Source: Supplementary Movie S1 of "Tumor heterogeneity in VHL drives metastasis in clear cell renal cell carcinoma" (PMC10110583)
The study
The authors delete the tumour suppressor gene VHL in renal cell carcinoma lines with CRISPR/Cas9 and test how cells with and without VHL behave, alone and together.

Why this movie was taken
It is a 2D scratch assay on mouse RENCA (RC) cells. Cells were grown to 90% confluence and a gap was scratched with a 200 µl pipette tip. VHL-WT cells carry mStrawberry (red, TRITC channel); VHL-KO cells carry EGFP (green, FITC channel). Both colours are cell labels only. Four panels: a, VHL-WT alone; b, VHL-KO alone; c, 1:1 mixture of both; d, the same mixture, TRITC channel only. White dotted lines follow the two gap edges in the first frame; the paper does not explain them. 10× objective; the methods give one image every 15 min for 20 h. No clock is printed. Scale bar 100 µm (panels b, c and d).

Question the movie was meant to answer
How do VHL-WT and VHL-KO cells move at a scratch, and does culturing them together affect the movement of the VHL-WT cells?

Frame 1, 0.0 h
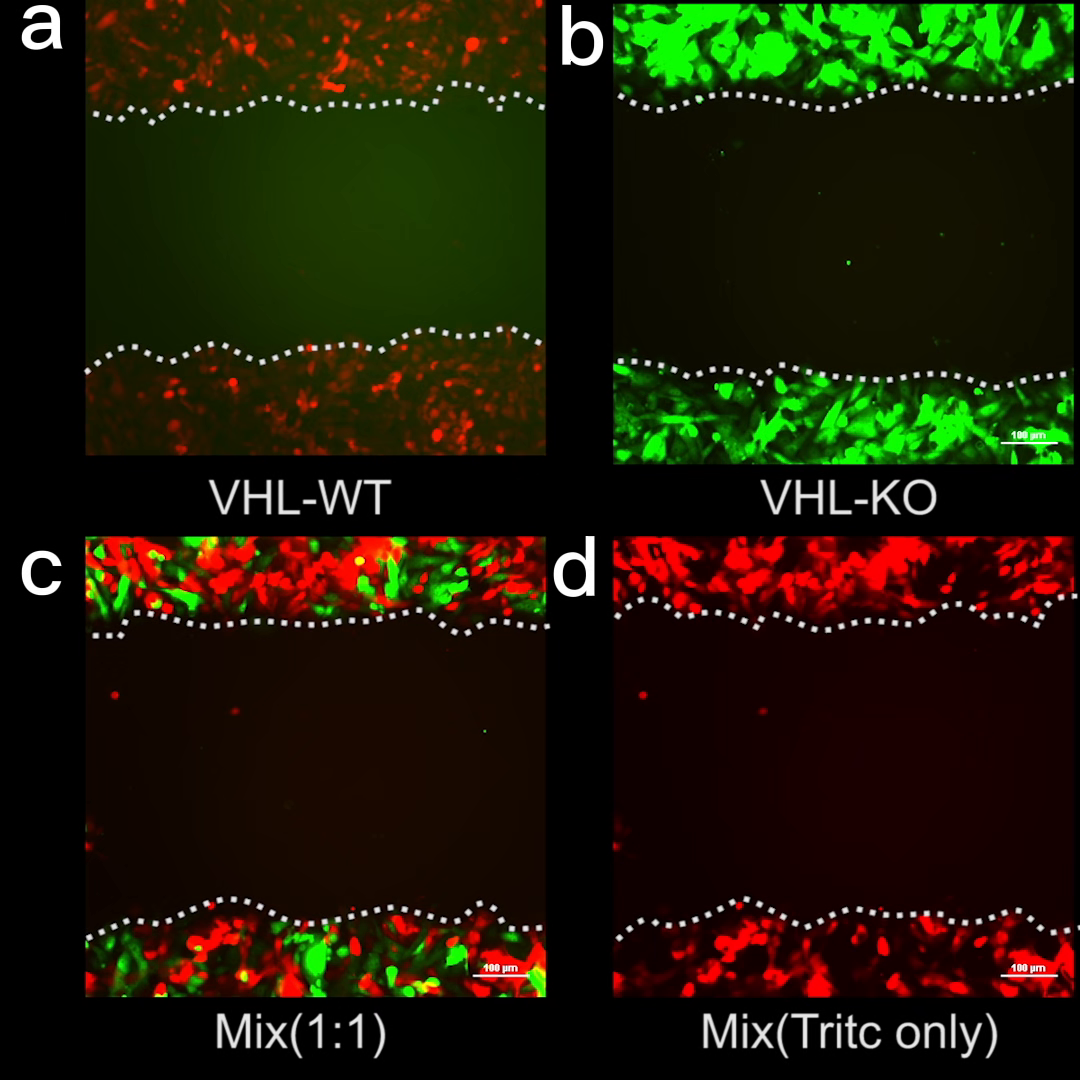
These RENCA cells are mouse renal carcinoma cells that have just lost their neighbours along two facing edges. Cells at such a free edge normally lose contact inhibition on one side, polarise, extend Rac- and actin-driven lamellipodia and crawl into the space, with those behind following. pVHL is the substrate-recognition part of a ubiquitin ligase that marks hydroxylated HIF-α for destruction. Without it, HIF targets stay on in normal oxygen, and in other renal carcinoma work this often brings a more mesenchymal, motile state. The mixture asks whether VHL-KO cells, through secreted factors, matrix or contact, change how VHL-WT cells move.

At this moment no migration has begun: the gaps are nearly empty and the cell sheets stop close to the dotted edges. Many VHL-KO cells are already elongated or spindle-shaped, though at a free edge they show no consistent orientation toward the gap. In the mixture both genotypes lie intermingled in patches at both edges, so either could lead. The few rounded mStrawberry-positive bodies in that gap are probably cells left by the scratch. The gap is about 480 µm with VHL-KO alone and somewhat wider in the mixture, so edge advance will compare better than closure. VHL-WT alone is dimly labelled, so its thin protrusions may be missed.

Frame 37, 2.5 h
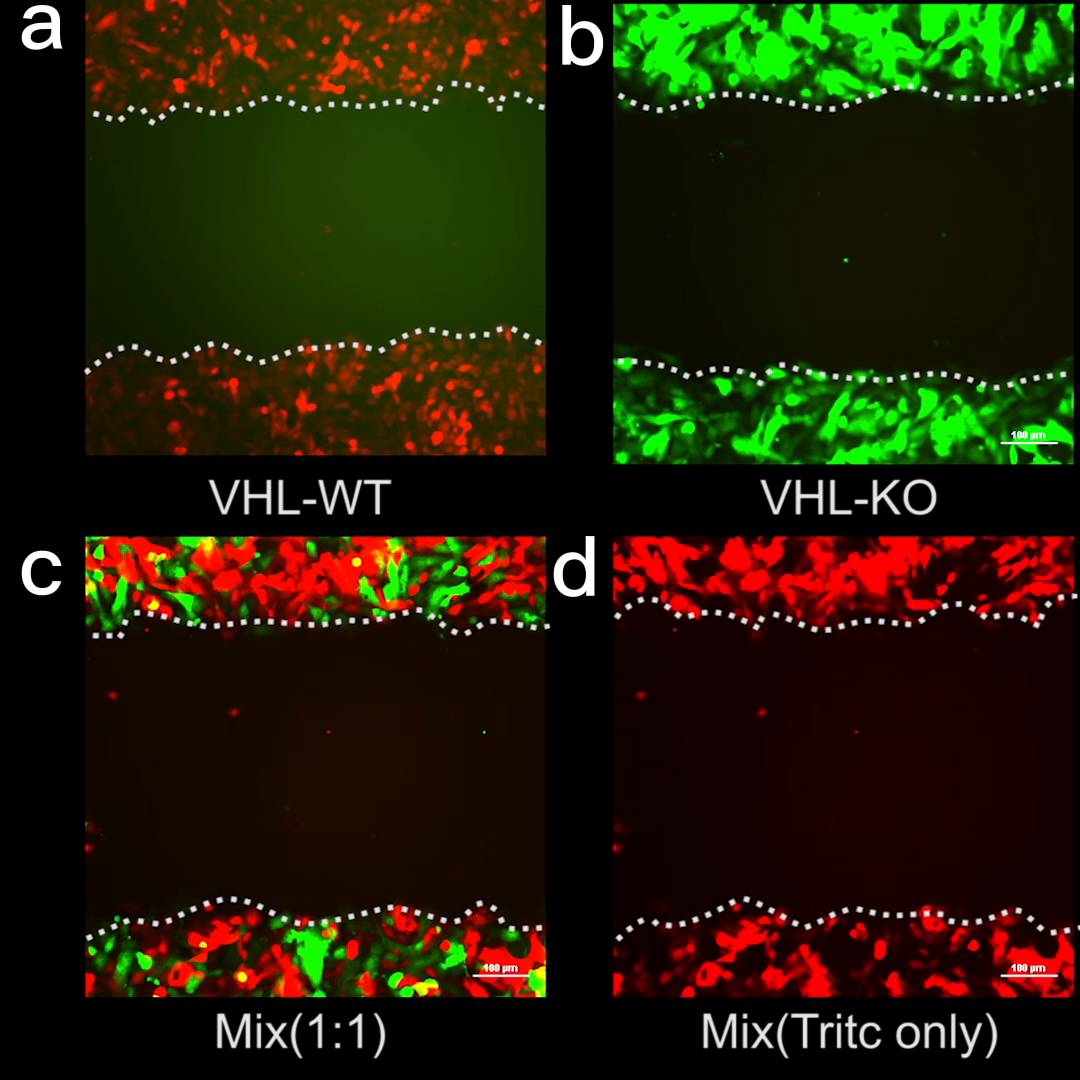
The cells are still mostly in the lag between losing their neighbours and crawling: they are reshaping and starting to spread at the free edge, but no sheet has made a sustained advance. VHL-KO cells alone show the clearest start. Their edge cells have filled much of the narrow space behind the dotted line, and a few faint, thin margins now cross it, probably early lamellipodia. This advance is at most a few tens of micrometres, so the gap has hardly narrowed.

In the mixture, cells of both genotypes reach the line in places and a few just pass it, with neither clearly leading. VHL-WT cells alone have barely moved their edge, though their dim label could hide thin lamellipodia. Any VHL-KO advantage is therefore only a hint, and an effect on mixed VHL-WT cells cannot yet be judged. The mStrawberry-positive bodies in the mixed gap are still nearly round and have not travelled, so they could be dying or simply slow to reattach after the scratch.

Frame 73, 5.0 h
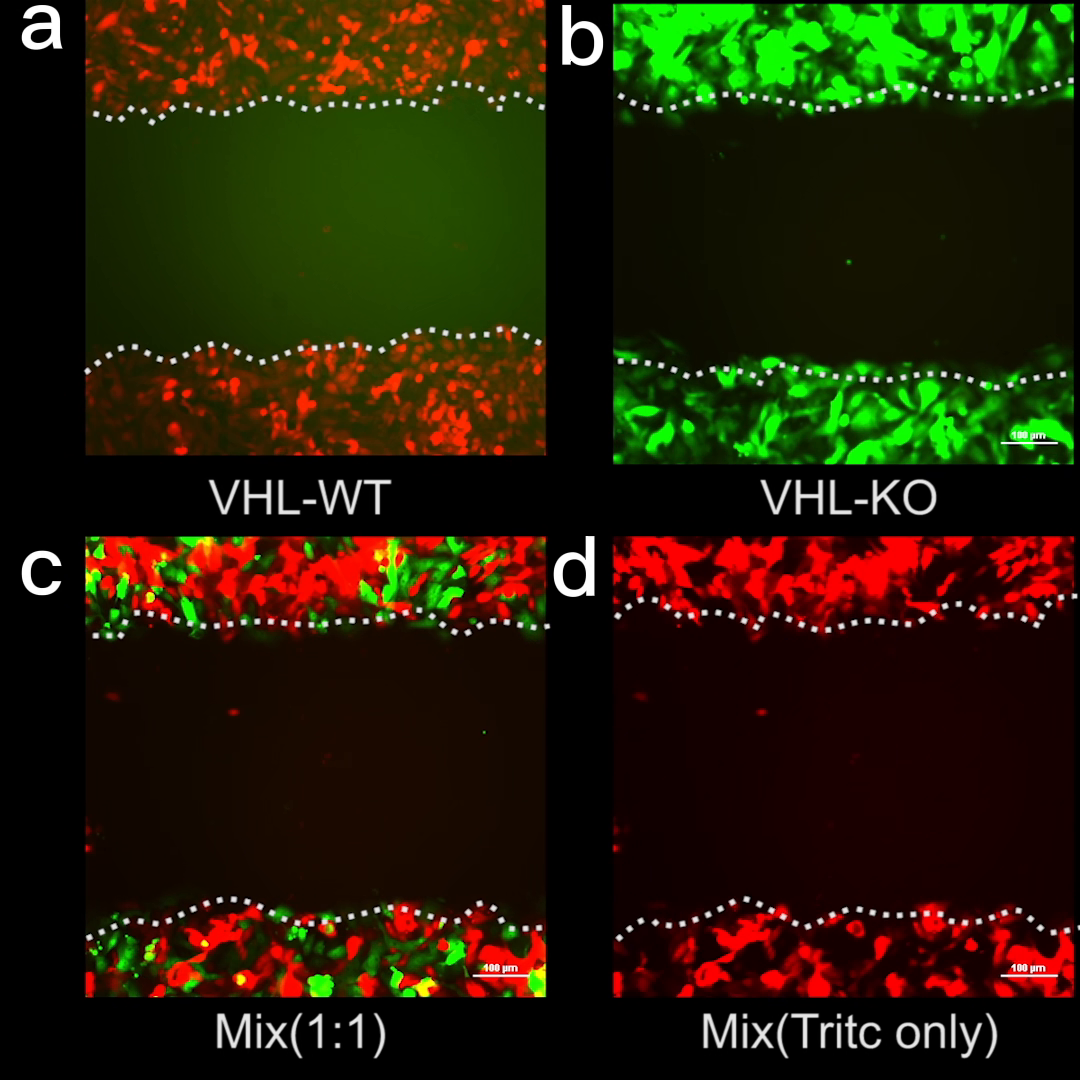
VHL-KO cells alone have moved from reshaping to crawling: edge cells on both sides now cross the dotted line, and on the lower side several bright bodies lie beyond it, with dimmer, spread margins further out. The front has gained roughly 20-40 µm in places and remains attached to the sheet, so cells are probably gripping new substrate with lamellipodia while neighbours follow. VHL-WT cells alone still hold close to their line, which strengthens the earlier hint of a VHL-KO head start, although their dim label could still hide thin protrusions.

In the mixture, a few cells of both genotypes protrude slightly past the line, but most of the front has hardly advanced. VHL-WT cells there have gained too little to show a co-culture effect. One isolated VHL-WT cell in the gap has flattened, lengthening to about 26 µm and dimming as it thins, which suggests it has reattached. Near the lower edge, a large, extended EGFP-positive cell or cluster abruptly contracts at about 4 h into a compact, lobed body farther from the gap. This could be mitotic rounding, detachment or early death; no division is visible.

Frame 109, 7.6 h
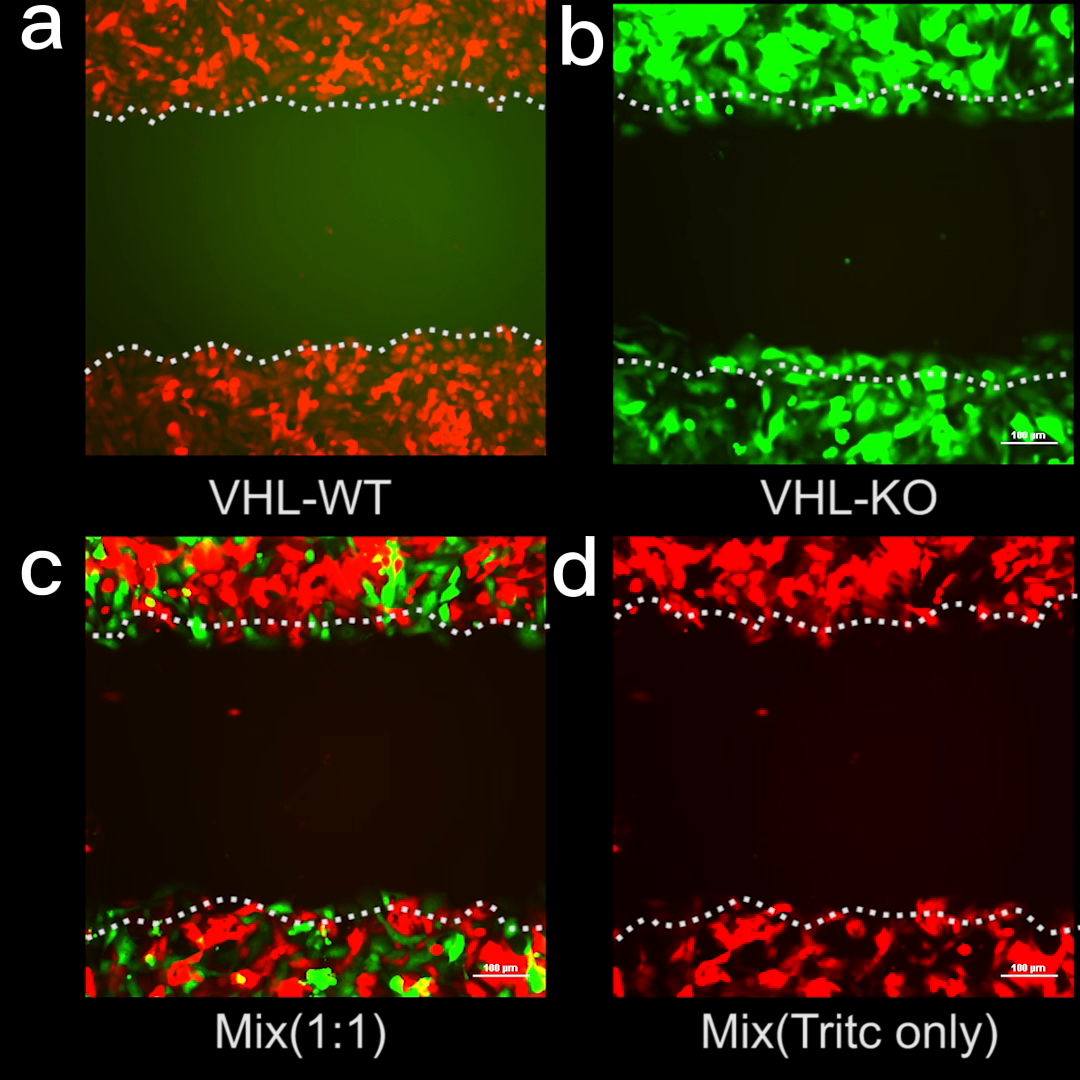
VHL-KO cells alone are now advancing as a connected sheet. Whole cell bodies have followed the early margins across the line on both sides, and the lower front has reached roughly 40-60 µm, about 8 µm/h over this interval if this series spans the stated 20 h. A fan-shaped cell behind that edge compacts and moves up to the line, so followers are advancing as well as leaders. At one end, thin spindle cells reach obliquely into the gap, a shape that fits the mesenchymal-like state expected from sustained HIF signalling, though HIF is not measured here. Staying together is less expected: in earlier RENCA work VHL loss lowered E-cadherin and cells entered a scratch individually (PMC4928183).

VHL-WT cells alone still hold at their line. In the mixture, cells of both genotypes extend perhaps 20-35 µm past the upper line. At the lower edge, faint VHL-KO cells protrude slightly further than most VHL-WT cells. The VHL-WT advance suggests a possible co-culture effect, but it is small and patchy.

The contracted EGFP-positive body remains compact after more than 3 h, making ordinary mitotic rounding less likely.

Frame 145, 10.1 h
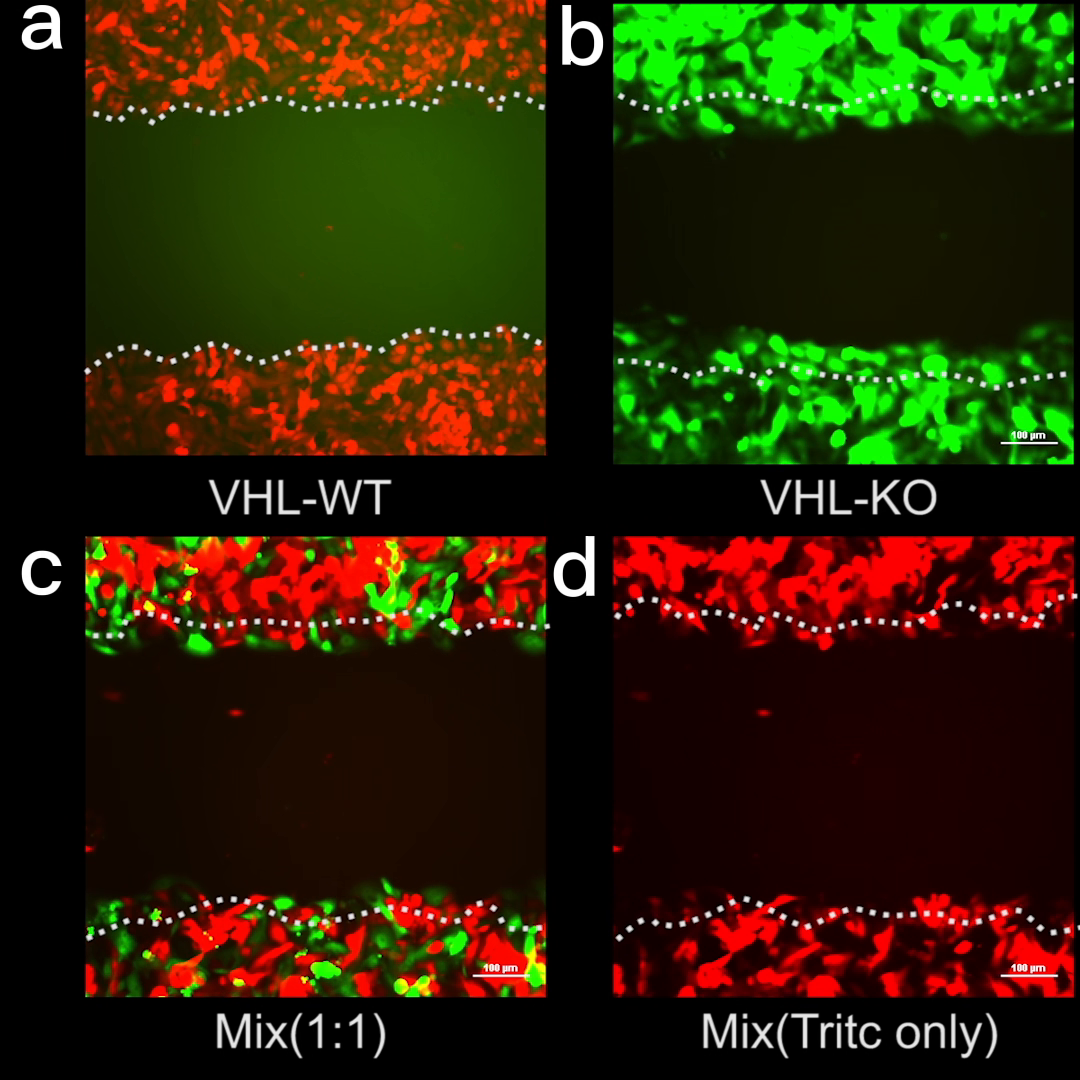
VHL-KO cells alone keep migrating as a cohesive front. Both sides gain roughly another 20 µm, or about 7-8 µm/h, bringing the lower front to about 60-80 µm past its line, and further at its ends. The gap has narrowed by about a quarter. Bright, compact cell bodies move forward while staying in contact with cells behind, so the advance is more than thin margins spreading. Traction by edge cells probably opens space for followers, though division could add some push.

VHL-WT cells alone still hold at their line. In the mixture, VHL-KO cells now form several of the most advanced points, about 50-55 µm past the line on each side. Mixed VHL-WT cells now cross the line along more of the edge, reaching 30-40 µm and in a few places about 50 µm, so their advance is becoming general instead of patchy. They move more than VHL-WT alone, but signalling from VHL-KO cells, following their tracks or being pulled through contacts would look alike here.

The lobed EGFP-positive body remains compact and looks smaller, making cell death or detachment more likely.

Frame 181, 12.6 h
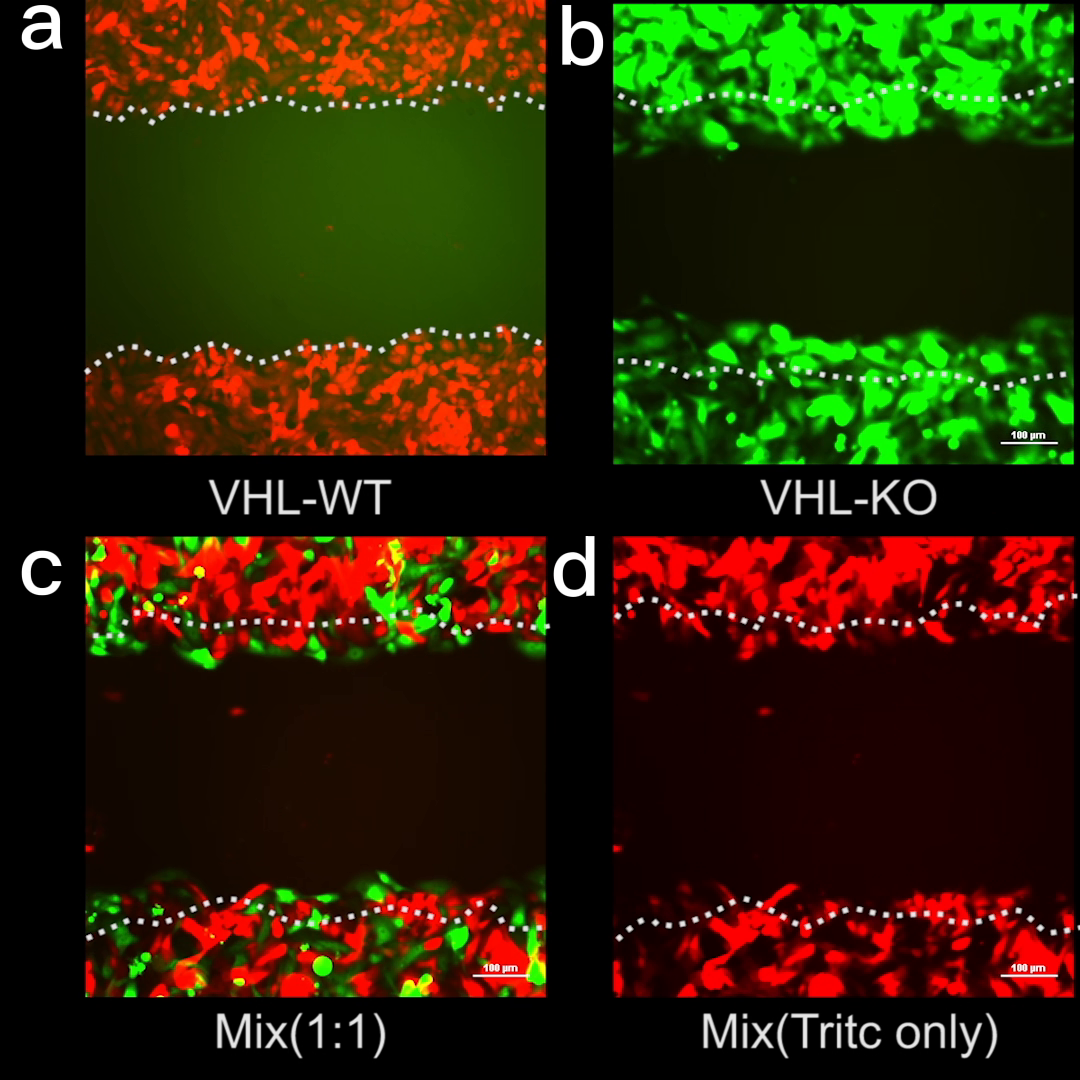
VHL-KO cells alone keep the same collective advance without slowing. Both fronts gain nearly another 20 µm, still 7-8 µm/h, leaving the gap about a third narrower than at the start. Edge cells largely keep their neighbours as they move, so contacts probably still couple leaders and followers. VHL-WT cells alone remain at their line, and the cells behind their edge hardly change place or shape, so this sheet lacks movement in general and not only outward direction.

In the mixture, VHL-KO cells still hold most of the furthest points, with one on the upper side now about 75 µm past the line. VHL-WT cells have moved up among them to about 30-60 µm in places, and one spindle-shaped VHL-WT cell reaches obliquely out of the lower edge. This strengthens the case that co-culture promotes VHL-WT advance, though the cause remains open and growth could contribute.

The lobed EGFP-positive body is now a smooth sphere, which fits a detached or dying cell; no division is visible.

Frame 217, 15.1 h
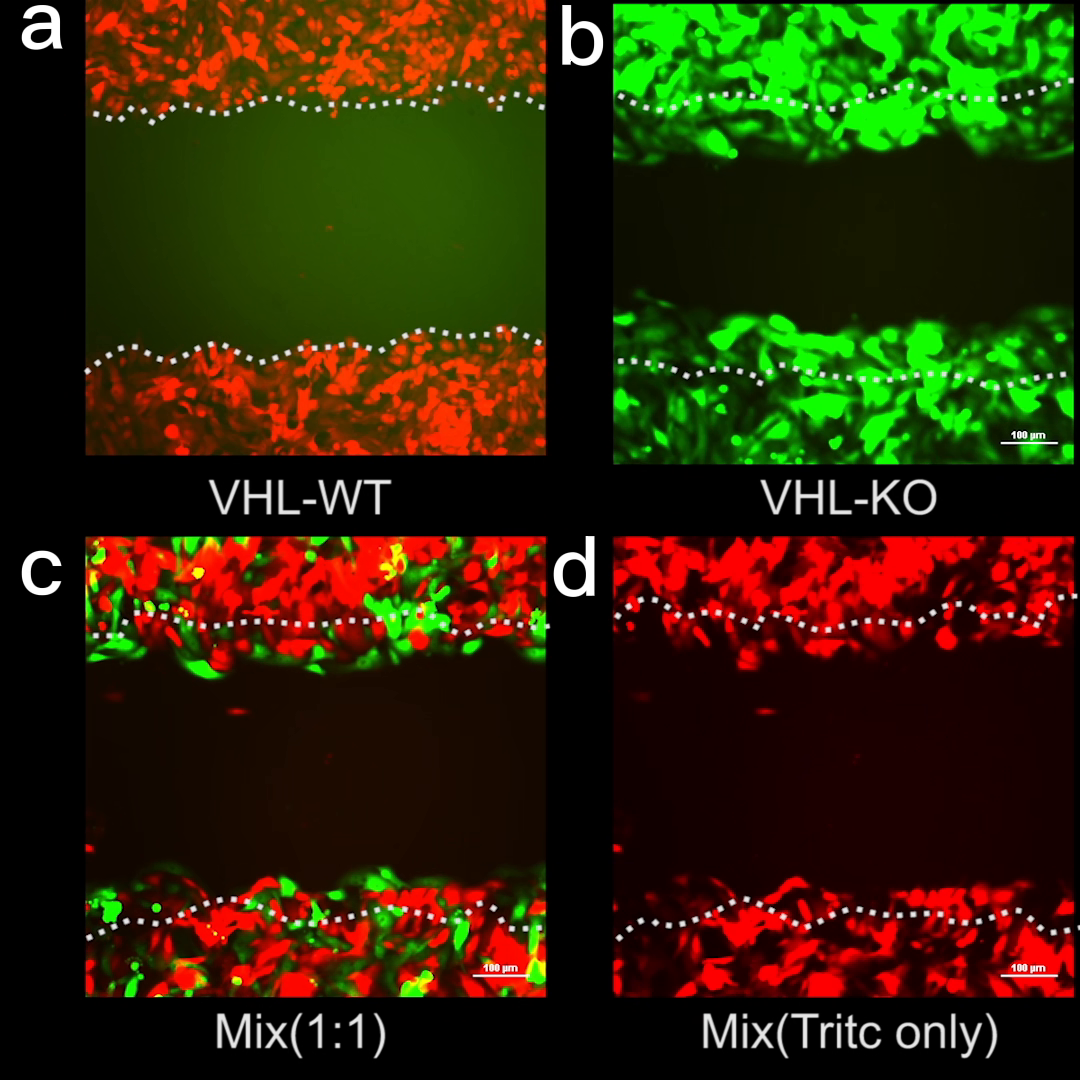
VHL-KO cells alone keep advancing collectively, with little sign of slowing. Each front gains roughly another 20 µm, leaving the gap about 40% narrower than at the start. A broad, wedge-shaped edge cell pushes out from the upper front, and bright cell bodies crowd up behind the lower margin. Traction at the front therefore seems matched by followers, though growth may contribute. VHL-WT cells alone stay almost fixed in place; the one exception is a small labelled body or protrusion at the upper edge that pokes about 20 µm past the line and draws back, with no cells following.

In the mixture, a VHL-KO cell remains furthest out on the upper side, about 95 µm past the line. VHL-WT cells follow close behind, reaching about 50-80 µm in places. The oblique VHL-WT spindle has bent along the lower edge, so outward orientation is not stable. Another VHL-WT edge cell has rounded up, possibly for mitosis; no division is visible. An isolated VHL-WT cell in the gap has stretched to about 30 µm without travelling. It shares the medium with VHL-KO cells, so a soluble cue did not visibly make this lone cell migrate.

The spherical EGFP-positive body has left its place, which favours detachment.

